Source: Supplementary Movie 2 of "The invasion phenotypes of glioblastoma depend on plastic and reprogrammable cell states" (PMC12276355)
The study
The authors use patient-derived human glioblastoma cell cultures, grafted into mice, mouse brain slices and zebrafish embryos, to ask how tumour cells spread through the brain and which genes influence the route they take. One gene tested is ANXA1.

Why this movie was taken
It is one of a set of zebrafish xenograft movies comparing different cell lines and ANXA1 manipulations; this one shows unmodified (ANXA1 wild-type) U3013MG cells. The cells express GFP (green) and were injected into embryos at 1 day post fertilisation. The host is a pigmentless Casper fish carrying kdrl:mCherry, which labels blood vessels; these are presumably the grey-white structures, though the legend does not give the colours. Single panel, embryonic brain, confocal microscope. The methods describe 24-h time-lapse imaging at 24 h after injection; frame interval and scale are not given, and no clock or scale bar is visible in the frames supplied.

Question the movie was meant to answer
How do the tumour cells behave over time in the embryonic brain, and where are they in relation to the blood vessels?

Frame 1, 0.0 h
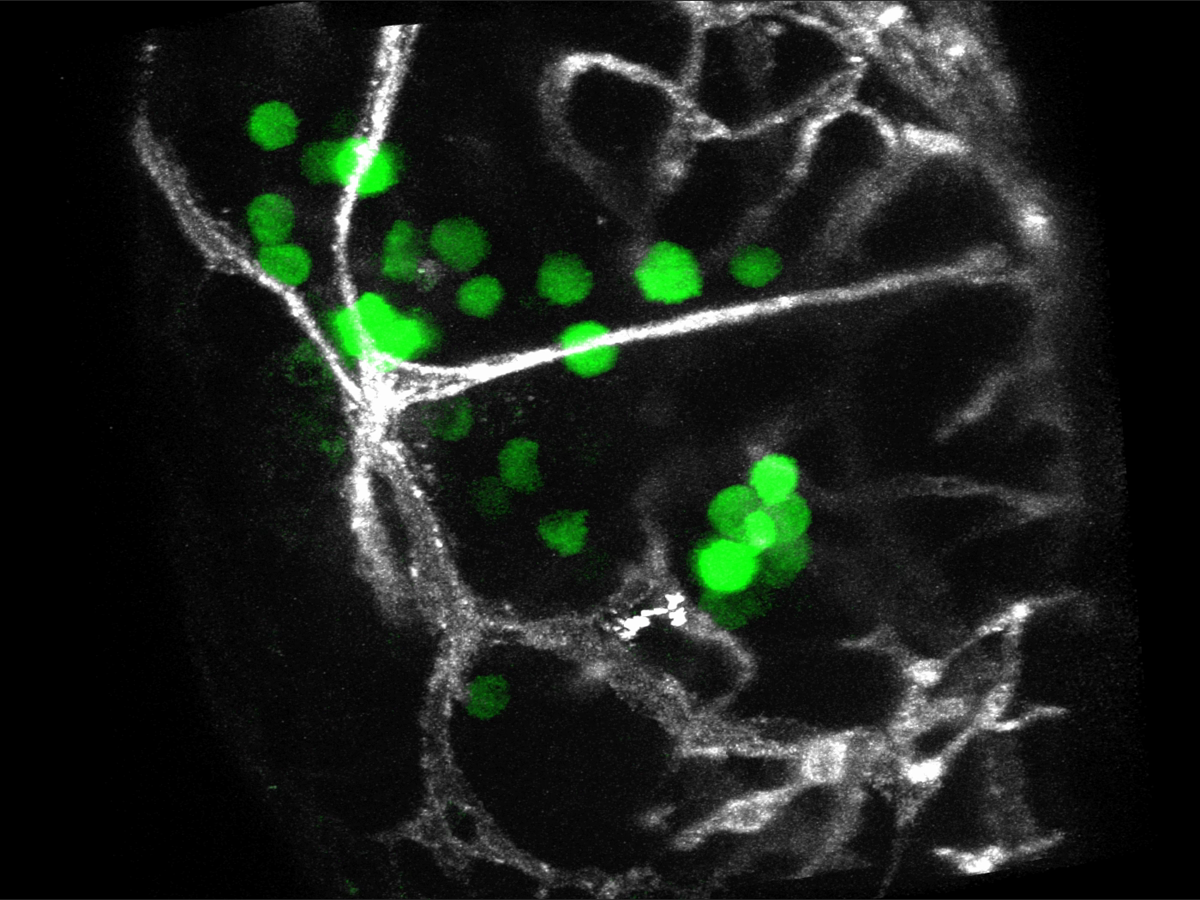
Human glioblastoma cells have been placed in a living embryonic brain whose vessels are still being built. Endothelial cells, presumably carrying the kdrl:mCherry signal, form wide channels, fine connecting branches and some tapering ends that may be sprouts. Between them lies unlabelled neural tissue and probably fluid-filled ventricle. The embryo lacks mature adaptive immunity, so it tolerates human cells, although its macrophages and microglia can engulf dying ones. In other work, glioblastoma cells invade by gripping the outer vessel wall and its matrix, or by moving through the tissue between vessels. ANXA1, a calcium-dependent membrane-binding protein, is intact here, so this movie provides the unmodified behaviour for comparison.

About a day after injection, the tumour cells show little sign of invasion. Most are smooth and round without visible protrusions, implying weak adhesion and little polarised actin-driven movement; they may be recovering from injection or sitting in fluid. Many are solitary, while one group is packed together like a small spheroid. Several cells overlie vessels, including a bright group beside the main vessel junction, but none clearly stretches along a vessel wall, and overlap could reflect different depths. A few dim, ragged cells may be deeper, changing shape or dying.

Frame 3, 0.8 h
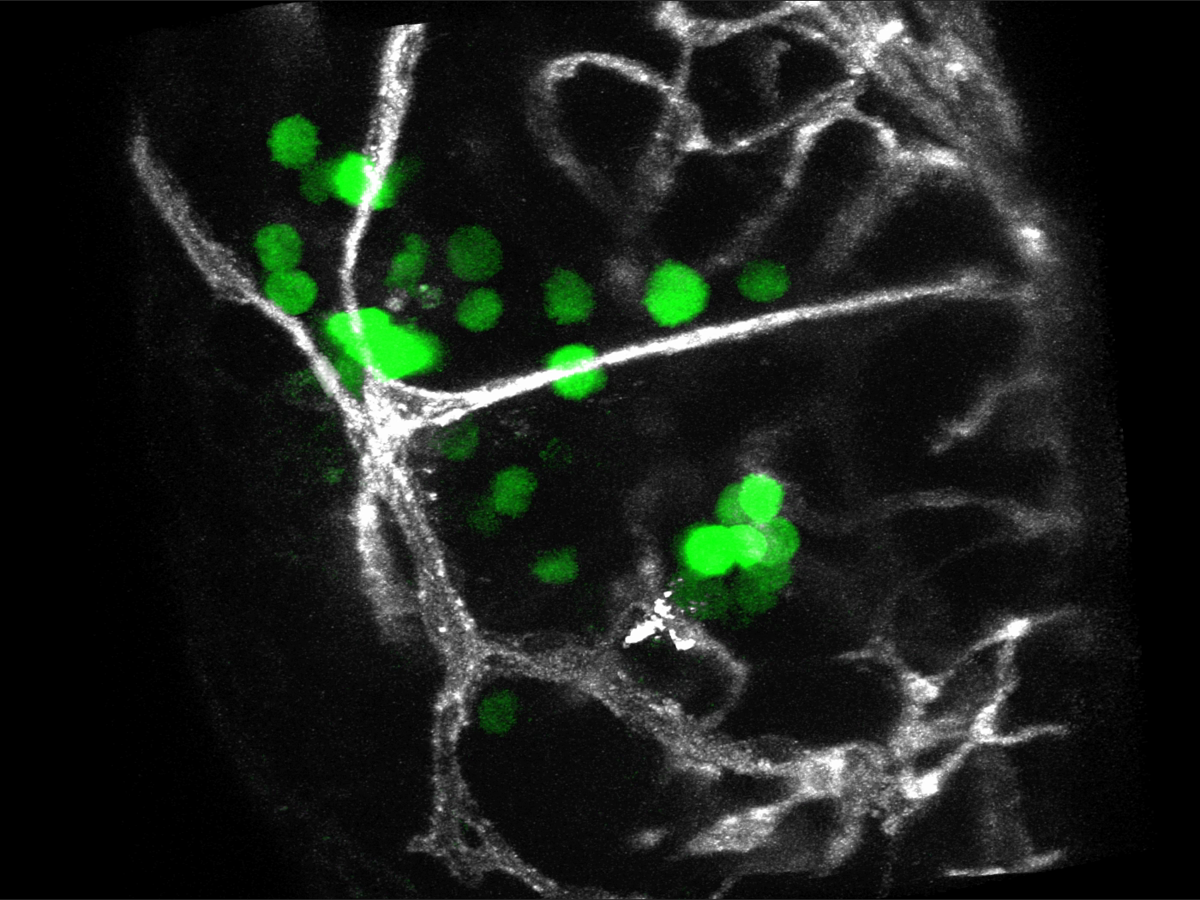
The tumour cells still show no directed invasion; over this interval they mainly rearrange their contacts. Most solitary cells stay round and shift together with the vessels, so much of their apparent travel is movement of the embryo or the field. The cell overlying the long straight vessel slips along its line by less than its own diameter, without flattening or extending a process, so this is not yet evidence that it grips the wall.

The packed group changes more. Its brightest cell moves in against its neighbours, so the cells must be mobile or loosely attached, perhaps through cell-cell adhesion and cortical contractility, although cells rolling in fluid or tilting in depth would look similar. The ragged cells between the vessels smooth or become more compact while keeping their GFP, which fits small shape changes better than rapid death. The vessel network keeps its pattern. An intensely bright, branched body beside it changes shape, possibly a phagocyte or residual pigment cell.

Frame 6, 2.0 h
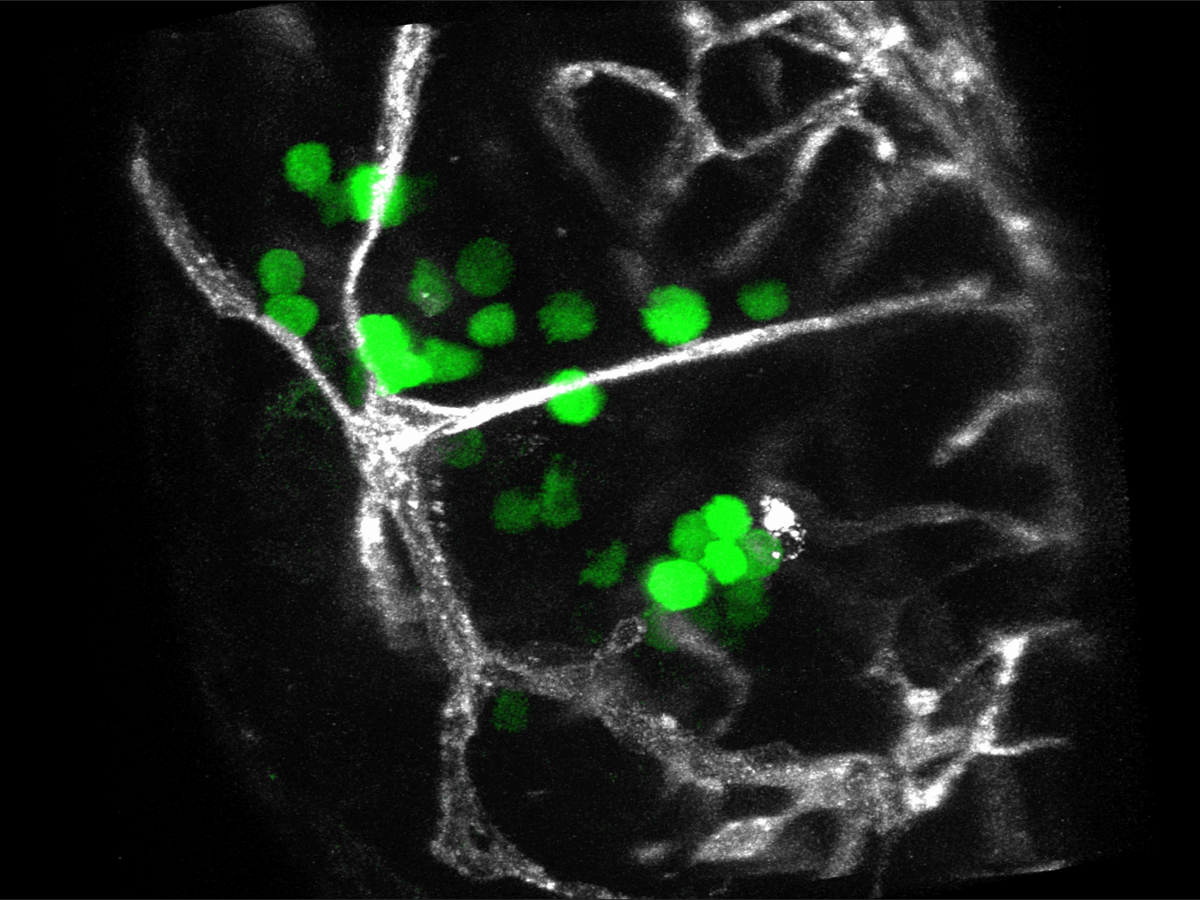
A host phagocyte, probably a macrophage or microglial cell, appears to be patrolling the tumour. The bright branched body crosses over the packed group by 1.2 h, lingers, and reaches its far side by 2.0 h, more compact and with dark, vacuole-like pockets. This mobility makes my earlier residual pigment cell suggestion unlikely. No tumour cell is visibly engulfed, and the crossing may be at another depth.

The packed group loosens, its bright cells becoming separately visible while it moves toward the lower vessel. The dim cells between the vessels travel the opposite way, toward the group, and some become ragged. The vessels barely move, so simple drift cannot explain this; weak crawling, fluid flow or local tilt could.

By the vessel junction, a dimmer lobe or cell tapers away from the bright group into the space between two vessels, perhaps early polarisation. The cell on the long straight vessel stays round and shifts sideways off its line, further weakening the case for wall-gripping.

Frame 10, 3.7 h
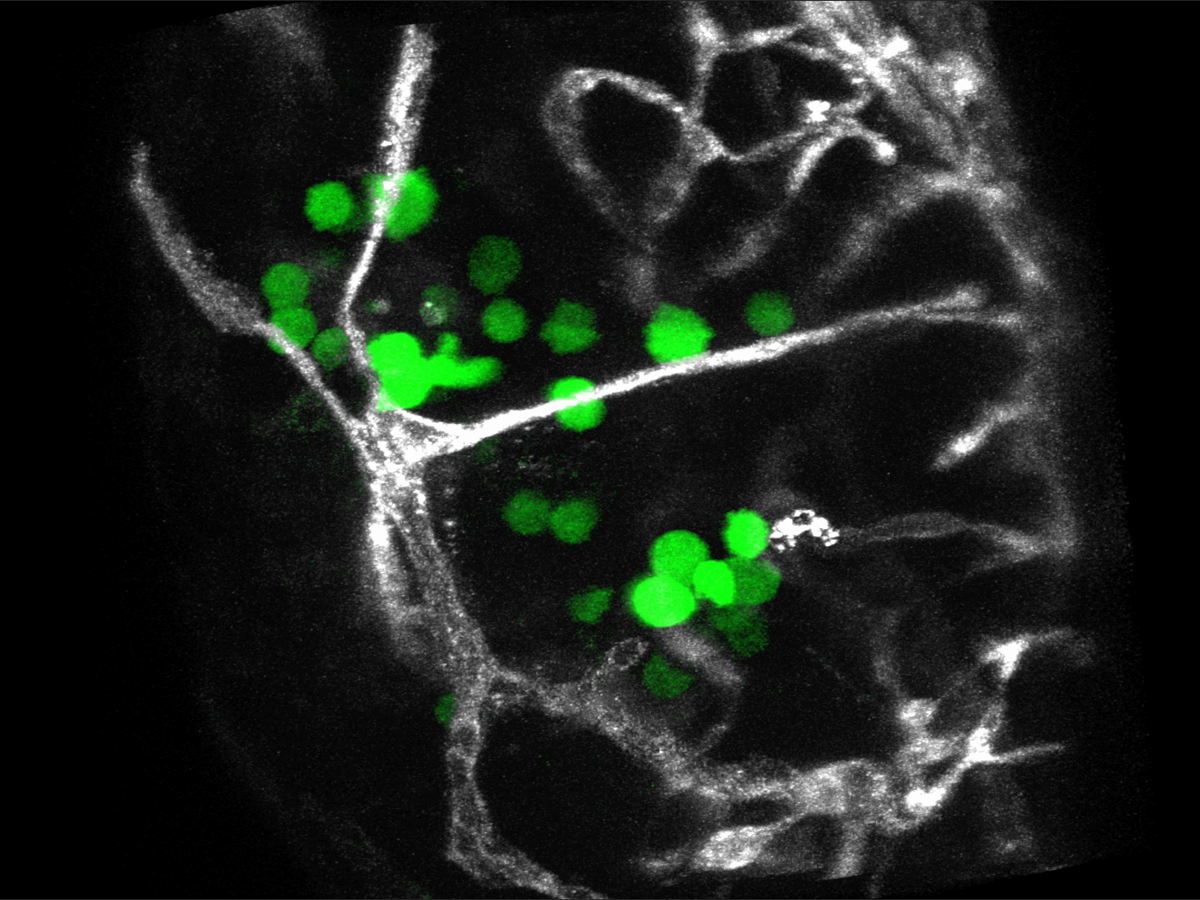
A tumour cell in the group beside the vessel junction is now polarising. The taper I noted at 2.0 h becomes a forked shape by 2.4 h, with one long finger and one short prong, and holds it to 3.7 h. Such persistence suggests actin-supported protrusion. It reaches into the space between the vessels, not along either wall, so it may be probing for adhesion; it could be a process of the large bright cell or the body of a neighbour pressed against it.

A dim cell inside the vessel loop meets the main vessel at 2.4 h, dims across it at 2.8 h, and by 3.7 h a thin crescent shows on the outer side. It probably squeezes over or under the vessel, or changes depth.

Elsewhere the cells remain round. The packed group opens further, and a dim cell separates toward the lower vessel, indicating weak cohesion.

The phagocyte sweeps back over the group by 2.8 h, then withdraws, ring-like vacuoles visible. The cells it crossed remain, fitting surveillance without engulfment. Near the junction, a small granular body with a bright speck now lies over a dimming tumour cell, so the two look like one.

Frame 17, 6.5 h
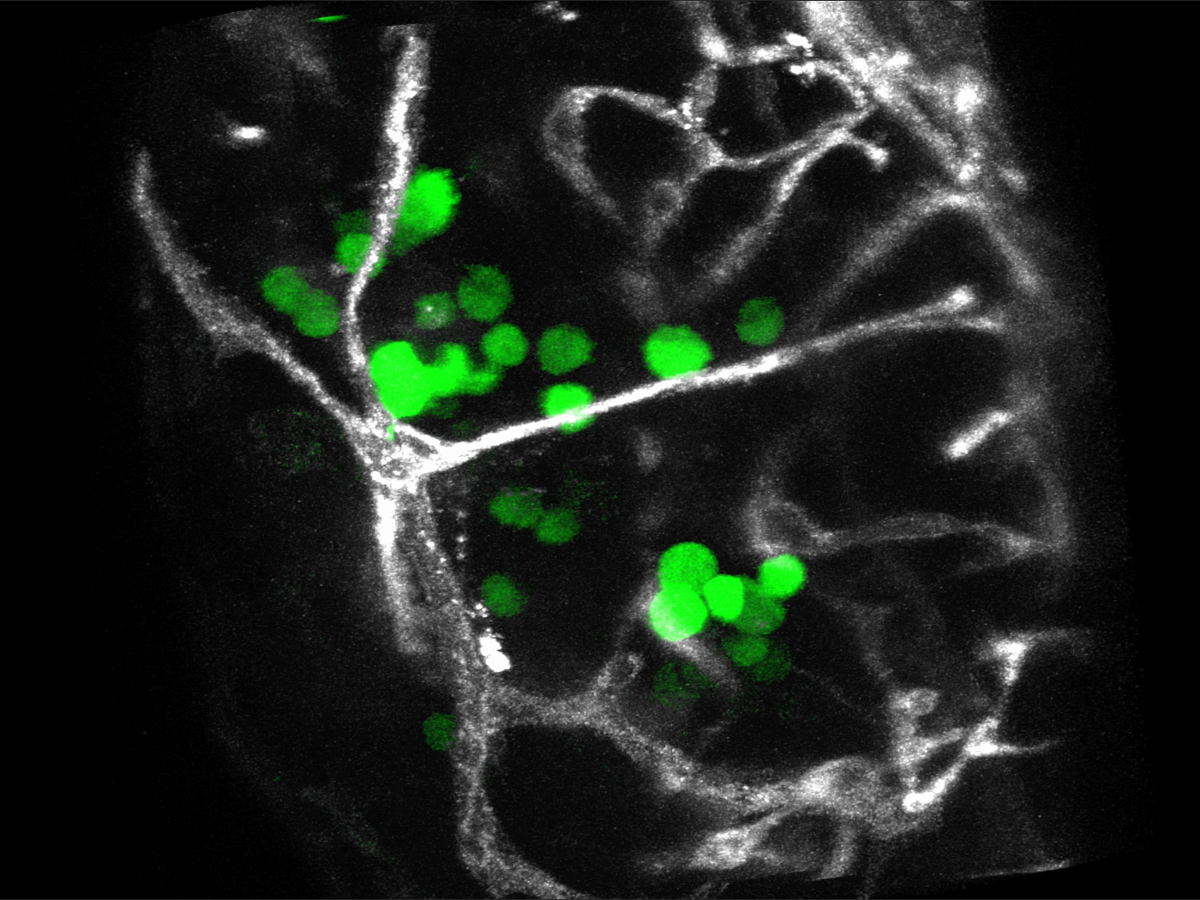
Individual tumour cells are becoming motile, and some approach or touch vessels. From 4.9 h, the dim, ragged cell beside the packed group travels nearly two cell diameters toward the main vessel, rounding up but not yet touching it. The nearby pair hardly shifts, so crawling is more likely than drift. The large bright cell at the junction tapers onto the vessel and from 5.3 h keeps a thin, beaded thread over its wall, the first contact that lasts. The cell on the straight vessel puts out a small point at 5.7-6.1 h and withdraws it by 6.5 h.

Along the upper vessel, a large cell lies beside the wall with a dimmer, tapered body against it, either its tail or a second, deeper cell. Its round neighbour moves across to overlap the vessel.

The forked shape persists but becomes shorter and lumpier, fitting a probe that fails to anchor.

The phagocyte recrosses the packed group, then shuttles around the main vessel. At 5.3 h it lies over the dim cell that passed the vessel; that cell is intact and round by 5.7 h. The phagocyte moves much faster than the tumour cells.

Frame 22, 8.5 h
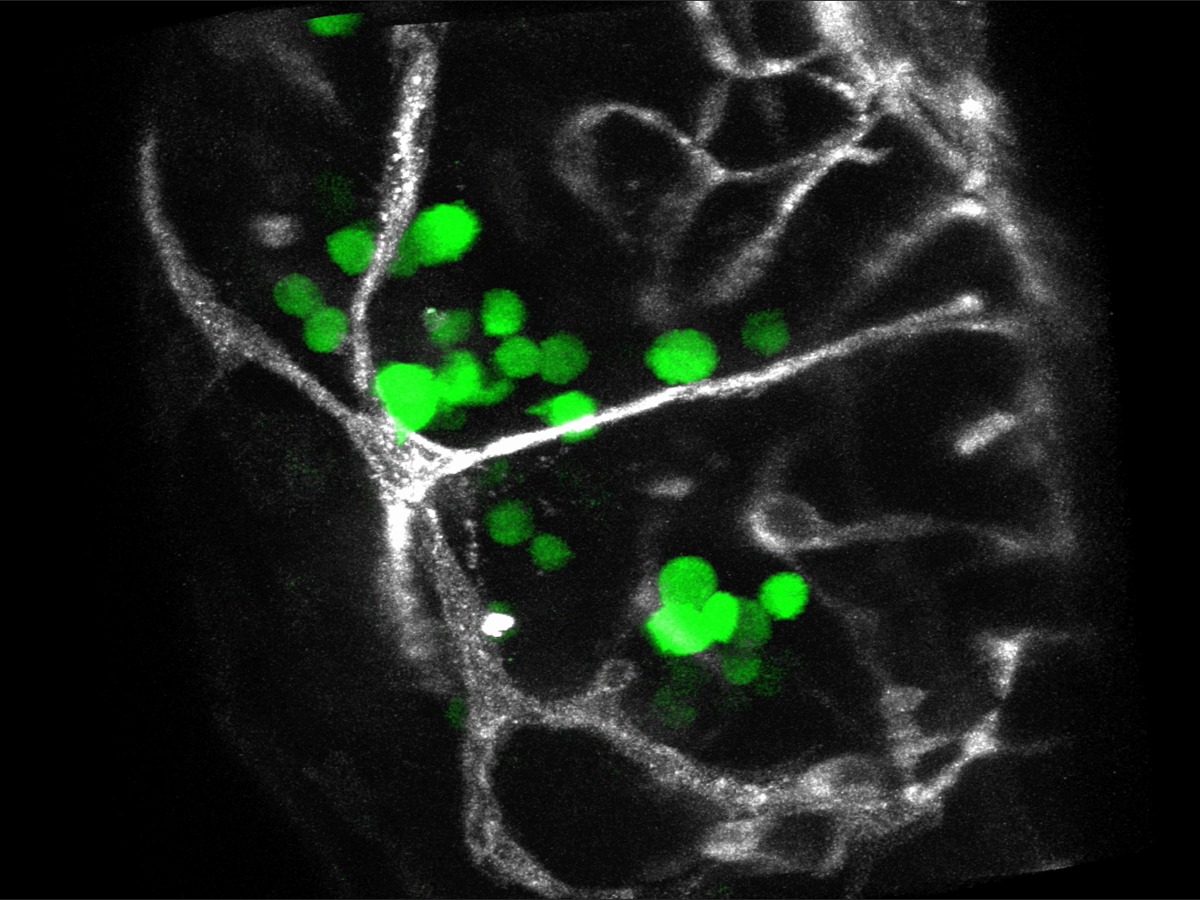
Protrusive activity continues at the vessels, but without clear migration along them. The cell on the straight vessel forms a second point by 7.7 h, extends a thin finger toward the junction by 8.1 h and partly withdraws it by 8.5 h. The finger runs beside the wall rather than spreading on it and the body barely advances, fitting brief actin-driven probing without firm anchorage. The large bright cell at the junction does hold its thread over the wall, which shortens to a blunt tip by 8.5 h; this is a longer contact, but its body does not follow. By the upper vessel, the round neighbour largely moves off the wall again, so that overlap was brief.

Contacts keep changing: two cells above the straight vessel come together, while the dim pair below it separates and rounds.

The phagocyte shuttles along the main vessel. The dim cell that travelled from the packed group has arrived beside the same vessel, and by 8.5 h the phagocyte covers most of it. That could be contact, early uptake or overlap in depth. A similar granular body near the far vessels until 7.7 h suggests at least two patrolling phagocytes.

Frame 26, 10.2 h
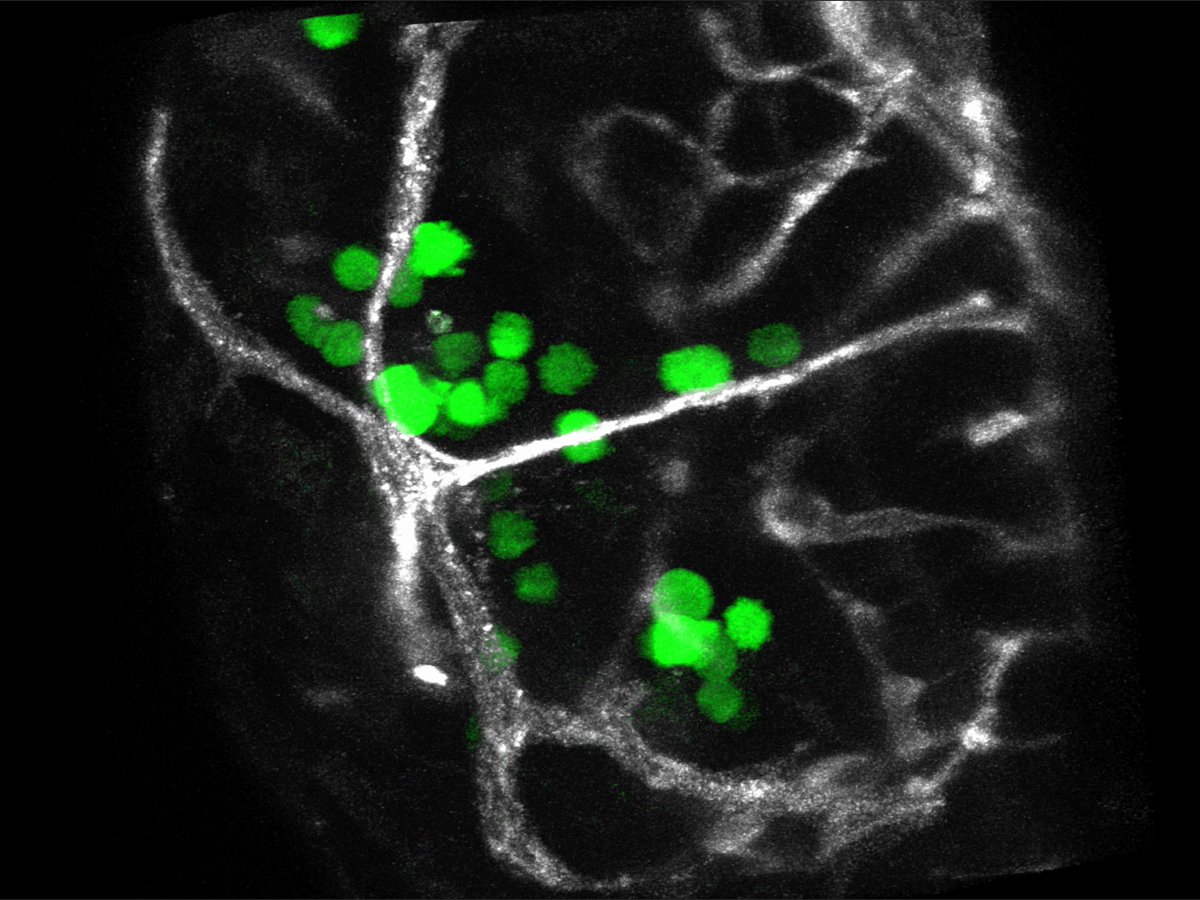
A migrating tumour cell reaches a vessel while several others round up with knobbly edges. The phagocyte leaves the dim cell by 8.9 h and crosses the main vessel; the cell is still there, with its GFP, so it was not taken up at once. By 9.4 h that cell overlaps the main vessel wall and stays on it to 10.2 h, ragged and with a small bud. This is the clearest approach from tissue to vessel so far, though overlap in depth remains possible.

The cell on the straight vessel withdraws its finger by 9.4 h and sits rounded across the vessel. The forked shape near the junction rounds up as a separate cell beside the large bright one, so the fork probably belonged to that neighbour. The bright cell loses its vessel tip by 9.8 h. Along the upper vessel, the large cell becomes knobbly and the dim body beside it rounds into a distinct cell, so it was a neighbour rather than a tail. Higher cortical contractility and blebbing would explain this, although cell stress could look similar.

The large cell above the straight vessel stays slightly flattened against the wall without advancing. The granular body with the bright speck parts from the tumour cell it overlay.

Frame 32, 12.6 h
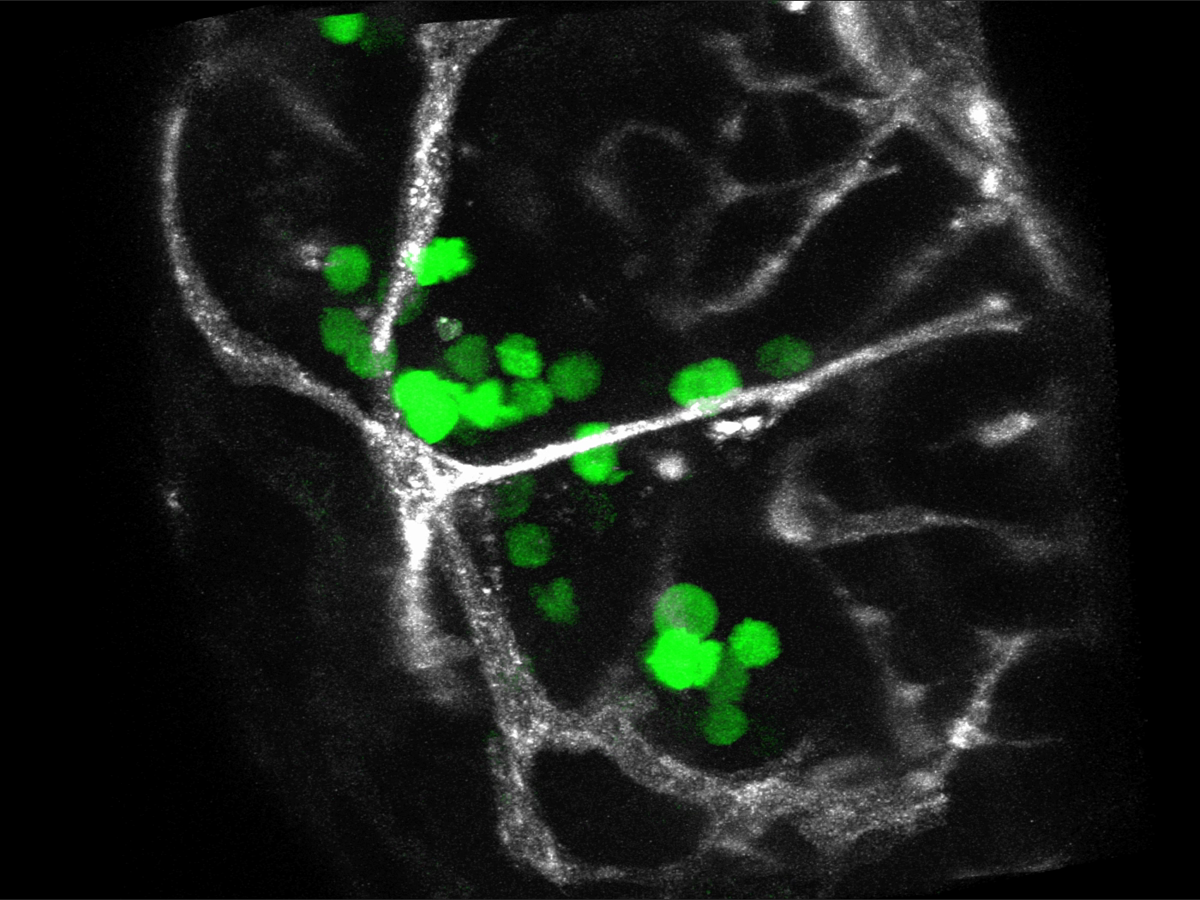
A tumour cell on the main vessel disappears while the others probe locally and the phagocyte patrols. The dim cell that reached the main vessel turns patchy from 10.6 h and is almost gone by 11.4 h, leaving a faint speckle on the wall, whereas the dim pair nearby keeps its signal, so bleaching is not the cause. It may have died, thinned out along the wall or moved out of depth. The phagocyte covered it about two to three hours earlier, which makes damage from that contact possible but unproven.

The cell on the straight vessel puts out a small knob by 11.4 h that becomes a ragged lobe by 12.2 h and shortens by 12.6 h. It points away from the wall into the tissue and appears before the phagocyte arrives there, so contact probably did not trigger it. The flattened cell keeps its edge on the wall without advancing, suggesting contact without traction. Near the upper vessel, one of the paired cells edges in to overlap the wall.

The phagocyte climbs the main vessel, detours into the tissue at 11.4 h, then follows the straight vessel. It covers the protruding tumour cell at 12.2 h and is past it, vacuolated, by 12.6 h; that cell remains.

